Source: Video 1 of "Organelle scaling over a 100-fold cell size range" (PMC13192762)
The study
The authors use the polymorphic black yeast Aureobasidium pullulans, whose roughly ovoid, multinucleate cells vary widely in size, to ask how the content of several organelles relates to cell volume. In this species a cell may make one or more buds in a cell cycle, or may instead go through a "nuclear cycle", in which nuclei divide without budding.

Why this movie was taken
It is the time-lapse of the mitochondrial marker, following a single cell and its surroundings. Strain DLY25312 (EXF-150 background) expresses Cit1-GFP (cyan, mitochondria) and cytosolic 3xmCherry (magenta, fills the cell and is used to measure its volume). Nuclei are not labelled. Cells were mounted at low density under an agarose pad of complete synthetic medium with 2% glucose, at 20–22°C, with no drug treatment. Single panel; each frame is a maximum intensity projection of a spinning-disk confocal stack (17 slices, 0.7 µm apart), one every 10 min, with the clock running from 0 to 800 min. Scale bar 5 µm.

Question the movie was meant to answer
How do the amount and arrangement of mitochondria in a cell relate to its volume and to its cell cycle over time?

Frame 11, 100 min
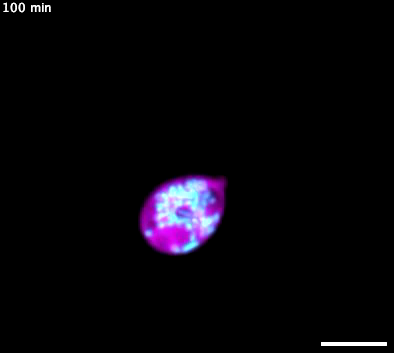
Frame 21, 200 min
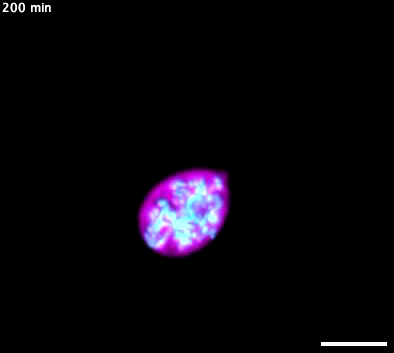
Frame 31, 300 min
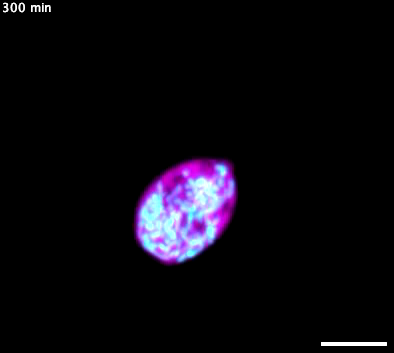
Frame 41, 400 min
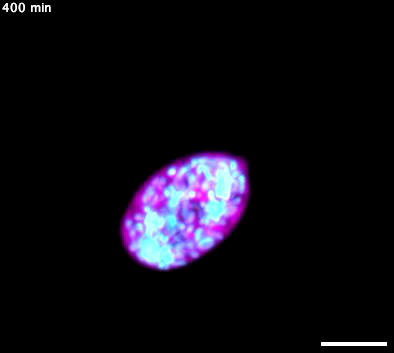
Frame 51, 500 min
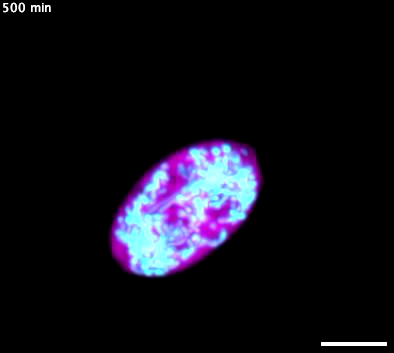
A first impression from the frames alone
Possible abortive bud attempts may precede each unbudded cycle, with roughly the same delay to mitochondrial withdrawal as real budding. Frames and notes: a nub forms at 80-100 min and stalls, and mitochondria leave the cortex at 160 min. The other pole turns angular at 250-290 min and softens, and mitochondria leave the poles at 320-340 min. Real buds appear at 510 min with withdrawal at 560-570 min, and at 730 min with withdrawal at 780-790 min. The delay is therefore about 50-90 min each time. Inference: the 'nuclear cycle' may begin with a polarity site that starts and fails, so it would be a budding cycle whose bud is abandoned rather than a programme that never polarises. The 510 min buds also arise beside the nub and at the end that was angular earlier, so abandoned poles may be reused. This is one cell, the second attempt is only a subtle shape change, and nuclei are unlabelled.

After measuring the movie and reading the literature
Tiny stalled bumps before some unbudded nuclear divisions
In two of four filmed cells of a many-nucleus yeast, a bump of half a micrometre or less appeared and stalled before the nuclei divided without a bud, but five of eight unbudded divisions had no shape change at all, so it may be an occasional abandoned bud start and is not a standard step.

What is missing comes first: no polarity marker was filmed, only two nubs exist, and the primary paper on unbudded cycles (Petrucco 2025) could not be reached. The cause of the nubs is therefore untested.

Aureobasidium pullulans can make buds and divide, or skip budding and let its nuclei divide inside an enlarging mother. The first reader saw shape changes before two unbudded cycles and proposed that such cycles start as budding and fail.

The first shape change is real. At 80-100 min one pole produces a sharp nub: curvature rises from about 0.8 to 2.4 per µm and height reaches about 0.5 µm, then it stalls and is smoothed away over hours. A true bud measured the same way was 1.4 µm at 520 min. The second event, at 240-310 min, is a flattened facet with two blunt corners and no outgrowth.

Mitochondria leave the cell edge at 160, 330 and 570 min and 780 min. Figure 2F marks mitoses of this cell at about 159, 340, 550, 619 and 768 min. Withdrawal therefore tends to go with mitosis, which alone would make any earlier event seem to precede it. The signal is noisy: the 160 min dip is no deeper than ones at 20 and 110 min, and the 619 min mitosis has none. The delays also differ: 80-90 min for the false starts, 50-60 min for real buds.

In the ER movie, a cell described as going through two nuclear cycles forms a small bump at 370-380 min; its two nuclei become four at 420 min and no bud grows. The bump is only about 0.2 µm by mask and near baseline at 450 min. Its first mitosis has no bump, nor do the unbudded mitoses in the vacuole and peroxisome movies.

The count decides the general claim: of eight unbudded mitoses, two had a nub, one a doubtful facet and five nothing, one of them in this same cell at 619 min. So unbudded cycles do not each begin as failed budding. For the two nubs an abandoned bud is slightly the best reading, from shape and timing; a yielding patch of wall remains a serious rival. The later right bud arises about 2 µm from the old nub, so the nub was not itself reused.

The source passages and figures opened (2, 4, 5, 7 and the supplement text) describe no stalled buds; nor do the passages read in the companion paper. A polarity sensor with a nuclear marker in many cells would settle it.

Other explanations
1. Wall mechanics: the nub is a local yielding of a weak or scarred wall patch under isotropic expansion, unrelated to polarity (about 35% for the nubs). For: the nub pole was already the most curved point at 0-70 min (0.7-0.9 /µm). Against: curvature rises about threefold in 20 min while projected area rises only a few per cent; in movie 2 the bump forms away from the high-curvature ends. Not tested directly. 
2. The opposite-pole facet is a stiff birth scar or contact flattening, not a bud attempt (about 65% for that event). For: flat, no outgrowth. Against: it appears and fades within about 80 min with no visible neighbour, and later buds arise within it. 
3. Segmentation, focus or compression artefact (under 5% for the main nub, about 10% for the movie 2 bump, whose measured height is near the resolution of the mask). Against: visible over many frames in two strains; the bump stays joined to the mother and shows ER. 
4. The shared delay is simply mitotic timing: withdrawal tends to follow mitosis, so any earlier shape event gives a 50-90 min delay. This explains the timing claim best (about 75%). Against it as complete: no dip at the 620 min mitosis, and dips at 20 and 110 min without a marked mitosis.

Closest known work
Nearest opened: PMC13131616 (companion, organelle partitioning; passages). Same: species, real-bud timing (mitosis at 63.5 ± 10.5 min, cytokinesis at 70 ± 10.4 min), early organelle entry; mentions enlargement without budding, citing Petrucco 2025. Differs: the passages read describe no stalled bud in nuclear cycles. Left as new: two stalled protrusions before unbudded mitoses. 
PMC13192762 (source, opened in part): same cells, with mitosis and bud intervals plotted; no abortive buds described in the parts read. 
PMC12247967 (Allocation of resources among multiple daughter cells; passages opened): partitioning of bud growth among buds; nothing on abandonment found in the passages returned. 
PMC4728132 (competition between polarity sites in S. cerevisiae; abstract only): several Cdc42 clusters form and all but one are lost; no wall bump or unbudded mitosis in the abstract. 
Petrucco et al. 2025, the primary account of nuclear cycles, did not turn up and was not read, so prior description there cannot be excluded.

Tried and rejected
Rejected: that every unbudded cycle has a preceding nub (5 of 8 had no shape change, 1 of 8 only a facet). Rejected: that bud and nub delays are the same (80-90 against 50-60 min, n = 2 each). Rejected: reuse of the nub itself as a bud site; the later bud lies about 2 µm away. The left buds do overlap the old facet, but a general preference for poles would also give that. Mitochondrial withdrawal as a mitosis marker: not clean (dips at 20 and 110 min, low values at 200 and 240 min, none at 620 min). Curvature maxima above 3 /µm in movies 2-4 are unreliable where the watershed cut touching cells and were not used; raw frames were inspected instead. The red-channel variation index as a mitosis marker was too noisy to use alone. Growth during the nub was judged only from projected area.

